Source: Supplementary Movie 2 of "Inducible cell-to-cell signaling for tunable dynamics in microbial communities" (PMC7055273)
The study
The authors build an inducible quorum sensing circuit in E. coli (MG1655). Cells make the signalling molecule p-coumaroyl-HSL only from p-coumaric acid supplied in the medium. In the strain called iSLC the circuit is coupled to a lysis gene.

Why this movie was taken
To follow the strain at high magnification (60x) in a microfluidic gradient device with three p-coumaric acid concentrations: zero, 15 nM and 110 nM. The file description says "SLC", but the inducer and context point to iSLC. Grey is phase-contrast; green is taken to be GFP (sfGFP driven by the quorum-sensing-responsive pLux promoter). Each trap is about 100 x 80 µm and 1.2 µm high. The first and last frames each show one trap; the three conditions are probably shown one after another, but this is unsure, and the clock may restart. Printed clock: 60 min in the first frame, 1248 min in the last. The methods state one image every 6 min. No scale bar is seen.

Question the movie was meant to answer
How do cell number and green fluorescence in a trap change over time, and does this differ between inducer concentrations?

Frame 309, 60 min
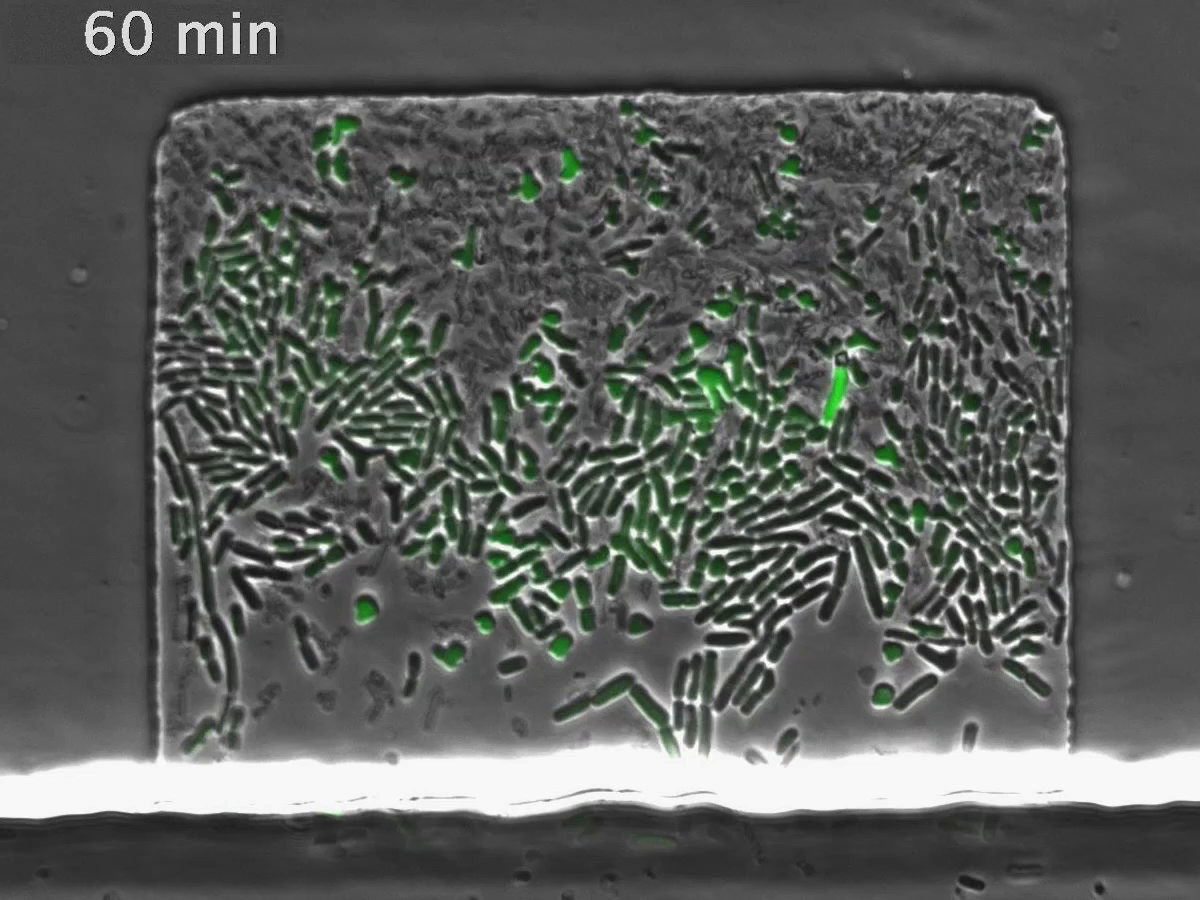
These E. coli live as a near-monolayer in a shallow trap that opens on one side to a flowing channel, which brings nutrients and p-coumaric acid and carries away signal and overflowing cells. Each cell can convert the inducer into p-coumaroyl-HSL, which diffuses between neighbours; once enough accumulates, pLux should turn on GFP and, through the coupled circuit, the lysis gene. The first trap shown, with no p-coumaric acid, stays packed for all 1254 min with low, patchy GFP, so the circuit rests near its leak. A patch of ghosts at its closed end and a few swollen, unburst cells near the channel suggest that leakiness still harms some cells.

In the second trap, labelled 15 nM, lysis is under way. The trap is still crowded at 48 min, but rods at the closed end are collapsing into a mat of pale ghosts, with scattered rounded cells among them. Many of these swollen cells carry more GFP than the rods, as expected if the circuit is on and their walls are failing. Most intact rods, packed across the middle, are only dimly fluorescent; several are constricted, so division probably continues. One elongated cell is exceptionally bright, showing how unevenly cells express the reporter. The sparse zone by the channel could reflect lysis or washout.

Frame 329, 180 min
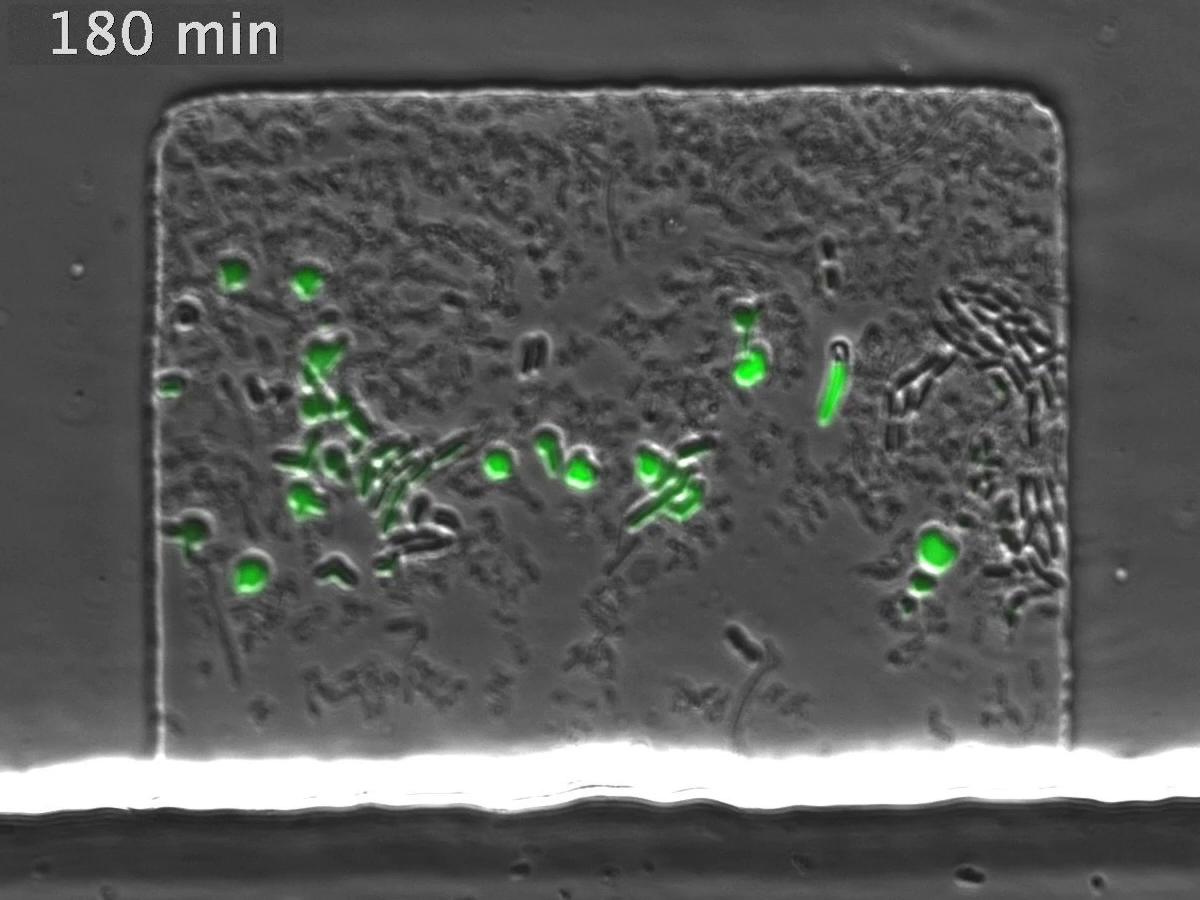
The population is collapsing by lysis, which spreads over about two hours rather than striking all cells at once. The closed end empties first, largely by 84 min, and the middle thins soon after. The dense patch along the side wall away from the survivors thins mainly after 132 min, and a small group near the channel lasts until about 156 min. Pale ghosts remain where rods had stood, so lysis, not just washout, removes many of them. Rods brighten before many round up into large, GFP-filled spheres, as expected if pLux drives reporter and lysis gene together. In a related lysis circuit, the lysis protein blocks an early step of wall synthesis and cells lyse as they try to divide (PMC2912849), so turgor would balloon the weakened cell until it bursts and leaks its GFP.

Along one side wall, dim rods have become a compact cluster since about 132 min, probably survivors regrowing with the circuit low as fewer producers remain and flow clears the signal. The exceptionally bright elongated cell has neither grown nor divided, so its brightness may reflect stable GFP undiluted by growth rather than the uneven expression I suggested.

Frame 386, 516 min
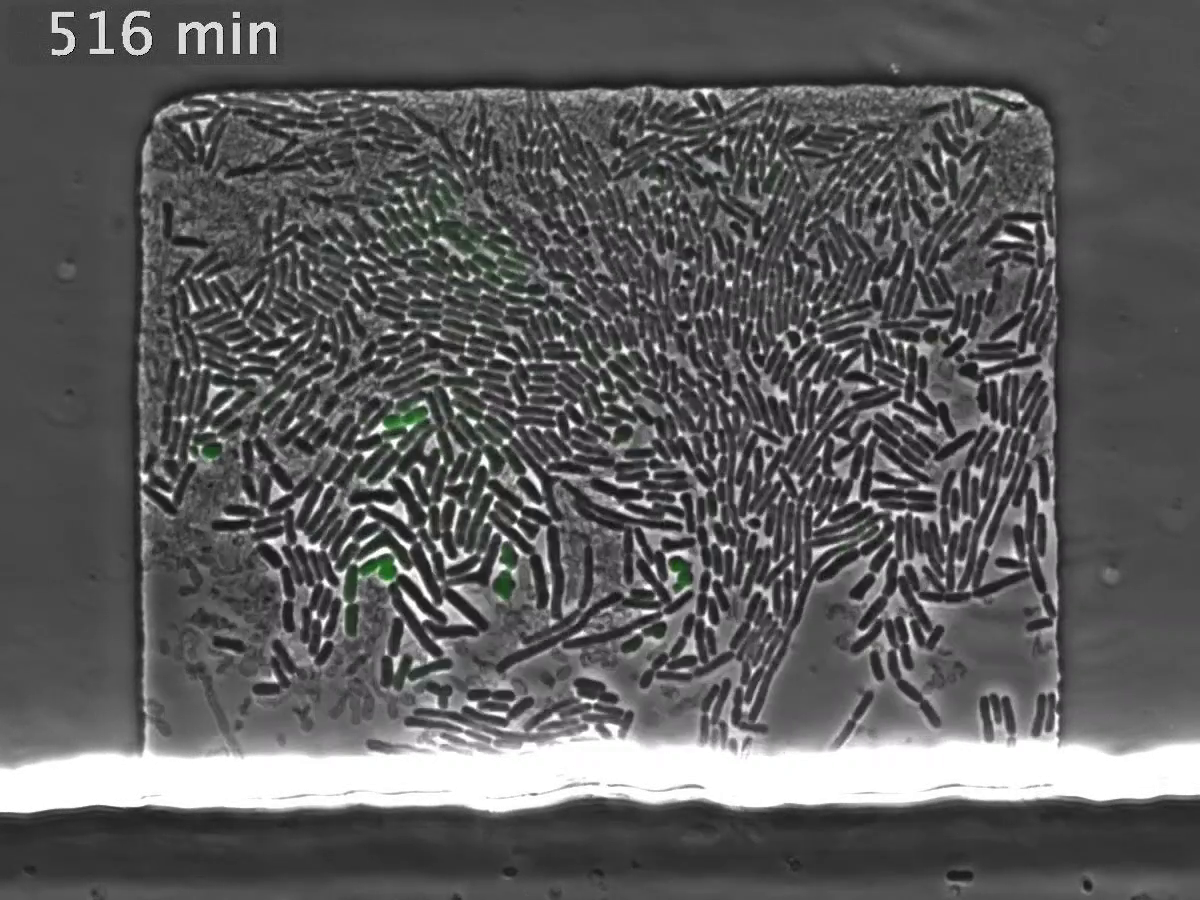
The population has recovered from lysis, and regrowth comes from a few survivors. Dim rods of the side-wall cluster keep dividing, fill about half the trap by 348 min and spread toward the opposite wall, displacing much of the ghost mat. With few producers and steady washout, p-coumaroyl-HSL probably stays too low to fire the circuit while growth dilutes leftover GFP. The old spheres disappear, presumably by bursting or washout. The bright elongated cell never visibly divides, loses about half its brightness between 360 and 372 min while a nearby sphere keeps its GFP, then drifts channelward and is gone by 408 min. Its membrane was probably failing, so it was damaged rather than a resting founder.

Survival was not confined to the wall: a few rods in the lysed zone found microcolonies that merge with the main front by 468 min. Some of these rods brighten while still sparse, and GFP-rich spheres appear nearby, so local crowding alone does not decide who lyses; signal from the larger colony or cell-to-cell variation could contribute.

By 516 min the trap is crowded again and mostly dim, with faint GFP in a dense patch. The first-regrown side has thinned after scattered cells there brightened and rounded, perhaps early local lysis, though outflow could contribute.

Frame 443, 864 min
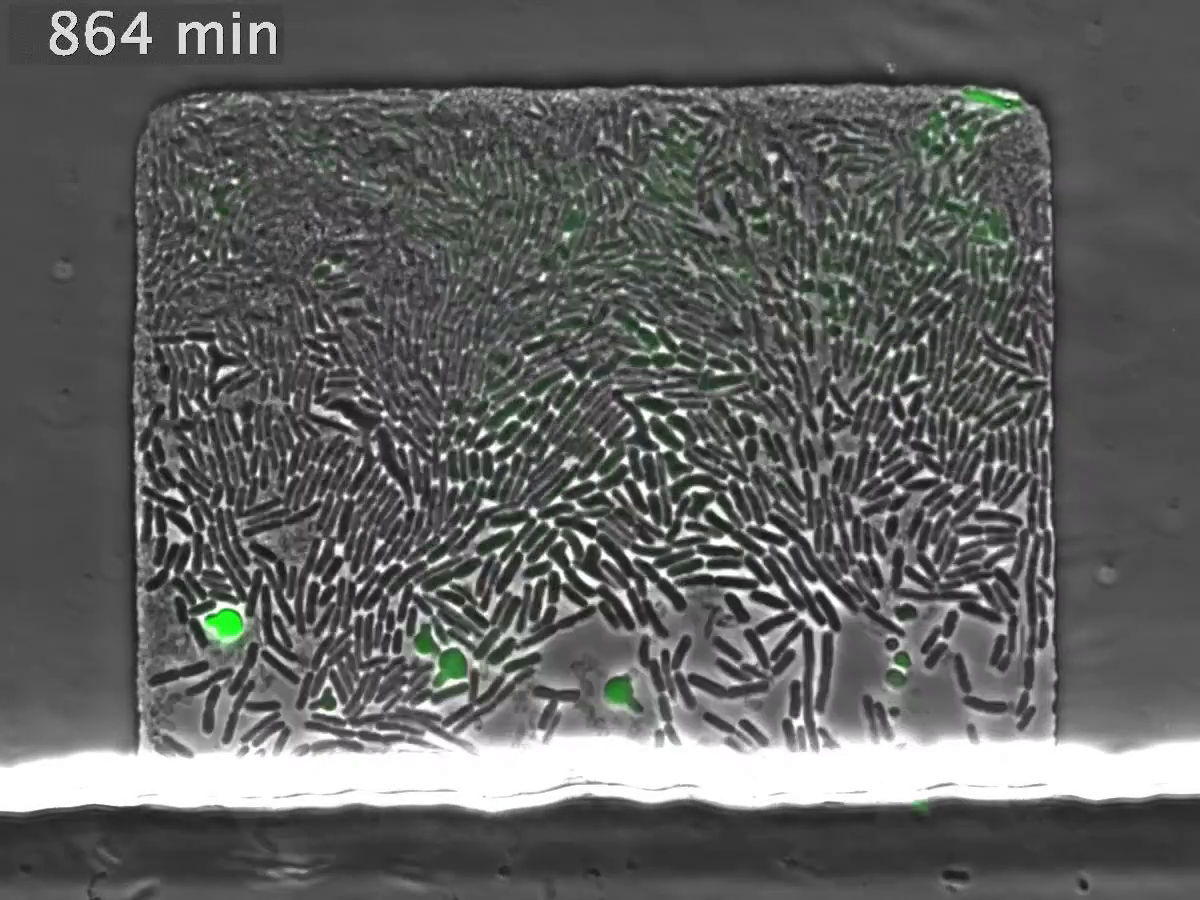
The population goes through a second, partial cycle: the circuit fires, many cells lyse and survivors refill the trap. By 576 min, GFP rises across the packed rods, strongest away from the channel, where flow probably clears p-coumaroyl-HSL least, and it peaks near 624 min. By 636 min many cells bulge into spheres, and by 684-696 min ghosts cover much of the closed end and the side that fired most strongly. Cell cover falls by only about a third, far less than in the first collapse. Many dying cells balloon at mid-cell or near a pole with rod-shaped ends still protruding, as expected if wall synthesis fails locally, perhaps at division sites. Some spheres hold GFP for an hour or more before vanishing.

The side that had thinned by 516 min refills with dim rods and largely survives, so it was probably out of phase with the rest. Its descendants spread across the trap by 804 min, alongside some GFP-bearing rods that survive in the centre. At 864 min the trap is crowded, rods at the closed end are smaller, probably nutrient-limited, and patchy GFP is returning, mainly on the surviving side and centrally. This suggests a third firing may be building.

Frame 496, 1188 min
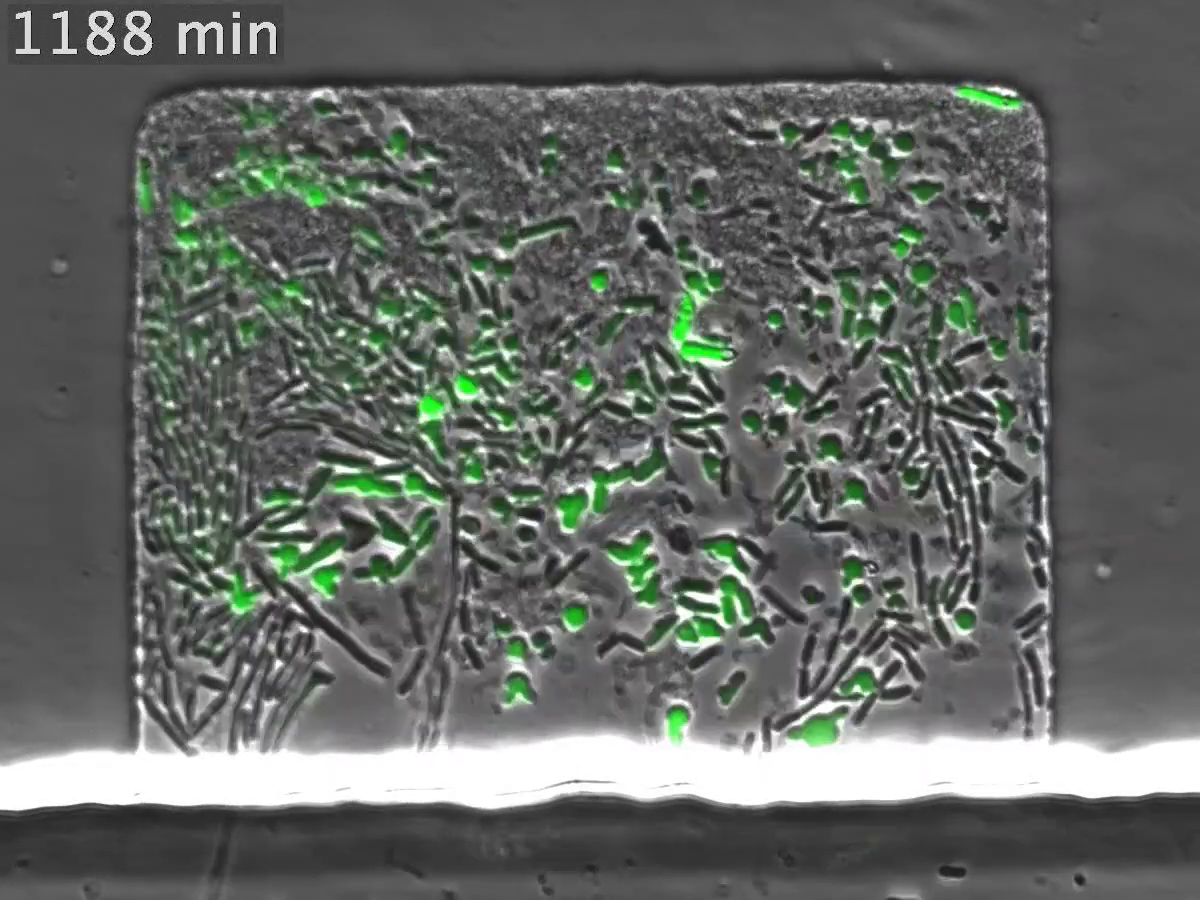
The population lyses twice in this interval, first partially and then almost trap-wide. The third firing starts at the closed end, where p-coumaroyl-HSL is probably best retained. GFP-bearing rods there bulge by 924 min and are mostly ghosts by 972 min, while many rods nearer the channel survive. Because so many survive, with cell cover down only about a fifth at its lowest near 996 min, the trap refills by about 1080 min, faster than after the earlier, deeper collapses. Cycle length therefore probably depends on how many cells each lysis spares.

GFP then rises in central and closed-end patches by 1128 min, and by 1188 min spheres and debris are widespread, even near the channel. Slender, dim rods, some filamentous, persist along one side wall, perhaps because they express the circuit weakly or out of phase. Dimness alone does not protect, since the dim central band at 1128 min is also largely gone, though outflow may contribute.

The very bright rod in the closed-end corner persists through both collapses without dividing, yet its GFP rises by about half. This suggests a cell that has stopped growing but still makes protein, so GFP builds up undiluted.

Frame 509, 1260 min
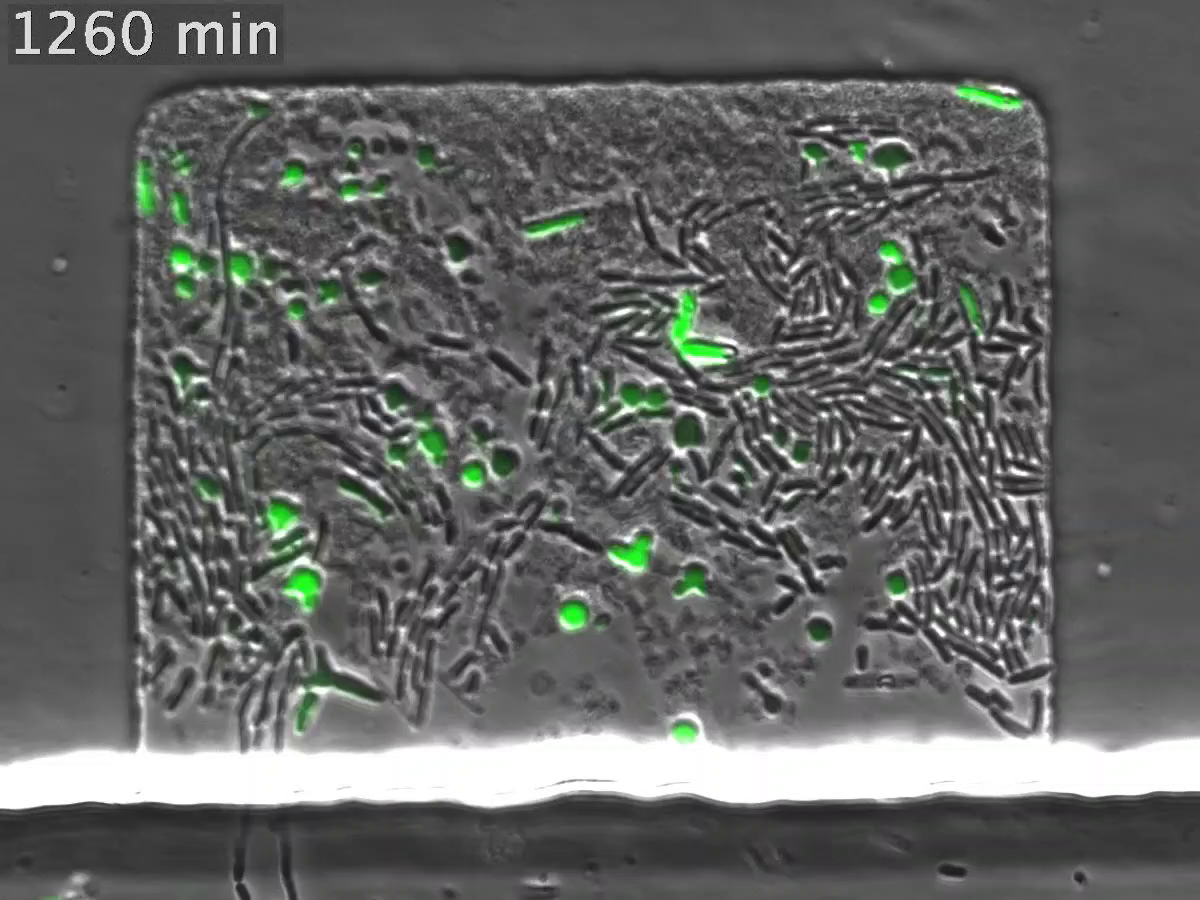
The fourth lysis runs out while survivors already regrow, so collapse and recovery overlap. Between 1188 and 1236 min many GFP-bearing rods and spheres, especially at the closed end, give way to pale ghosts. The GFP-bearing area roughly halves and cell cover falls to about half the trap. By 1224 min dim rods are multiplying near the opposite side wall, and by 1260 min they form a dense, aligned population reaching mid-trap. Low GFP fits a circuit reset by signal loss and dilution through growth. The slender rods I singled out earlier partly persist, but they are not the main source of this recovery.

Some of those slender rods have become very long filaments, a few reaching into the channel. Growth therefore continues while division is blocked, perhaps through sublethal lysis-protein activity or stress. Several GFP-rich spheres near the channel hold their GFP throughout, so ballooning can long precede complete leakage. The bright central pair and corner rod neither lengthen nor divide as neighbours multiply, strengthening the case for arrested growth.

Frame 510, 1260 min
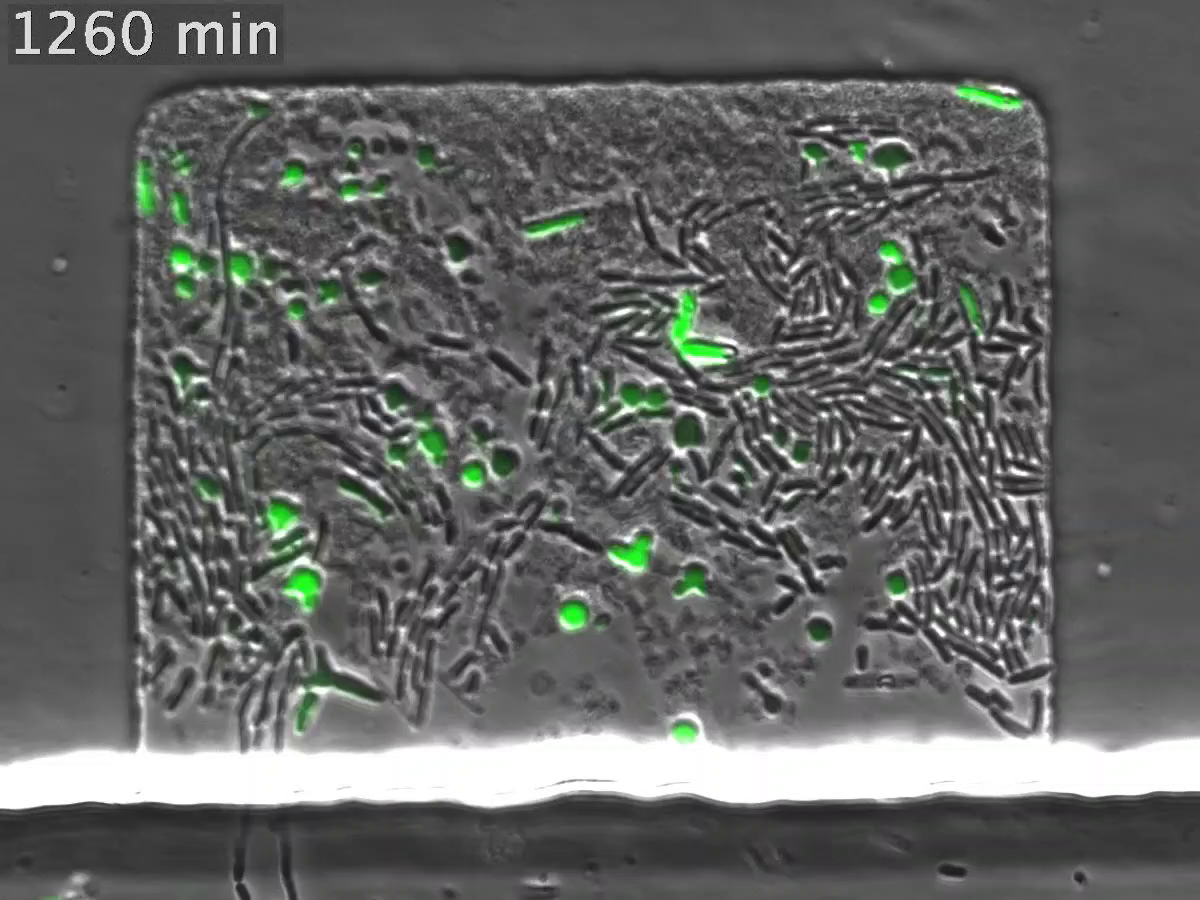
The population shows no change here: the clock still reads 1260 min, and every rod, filament and GFP-filled sphere is in the same place. No time has passed, so the stillness says nothing about growth or signalling, and it adds no support for arrest in the bright rods.

The trap therefore ends in early recovery from its fourth visible lysis, with dim, dividing rods growing among ghosts and GFP-retaining spheres. Cell cover was lowest near 192, 684, 996 and 1236 min, so the circuit fired repeatedly but not at a fixed period. The longest gap, about 490 min, followed a deep collapse that left only about a tenth of the trap covered. The next, about 310 min, followed a loss of about a third of the cover, and the shortest, about 240 min, a loss of about a fifth. This fits regrowth time setting the delay before p-coumaroyl-HSL builds up again.

This trap, at 15 nM, can so far be compared only with the trap at zero inducer, which stayed packed without repeated collapse. The cycling therefore appears to need p-coumaric acid, though each dose is seen in one trap.

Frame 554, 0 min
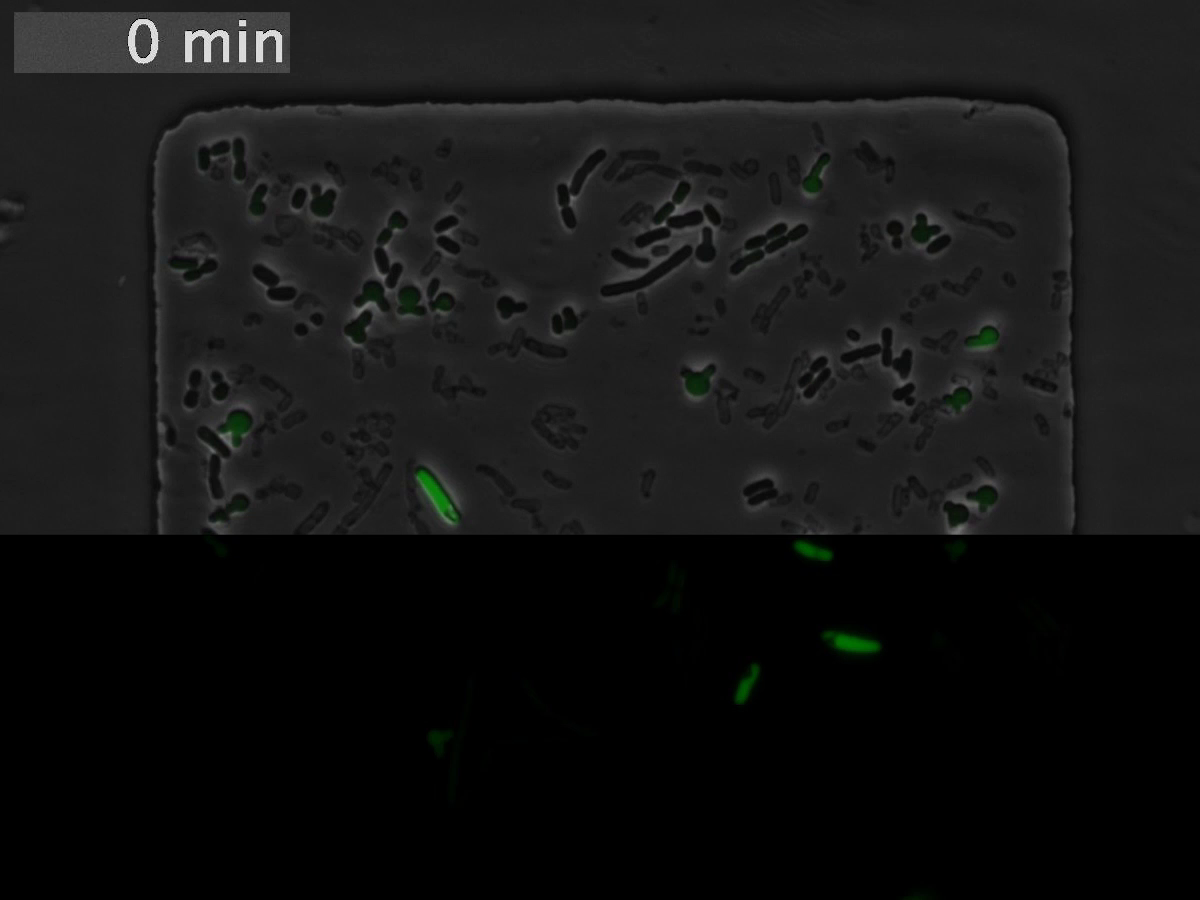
The system is now a separate iSLC population, labelled 110 nM p-coumaric acid, with the clock restarted at zero, so nothing here descends from the 15 nM trap.

This population already appears to be lysing or recovering from lysis. Pale, rod-shaped ghosts lie scattered among a few dark, intact rods, some in short chains that suggest division. Several cells balloon at mid-cell or near a pole and carry GFP, as expected if pLux is driving reporter and lysis gene together and the wall is failing. A few rods are far brighter, so expression is again uneven.

The inducer was probably present before recording began, letting p-coumaroyl-HSL build up, though leaky circuit activity is possible. The crowded trap without inducer makes leakiness alone an unlikely cause of so sparse a population. Phase contrast is missing near the channel, so only GFP-bearing cells show there, and the image is still fading in, so GFP cannot be compared with the earlier traps.

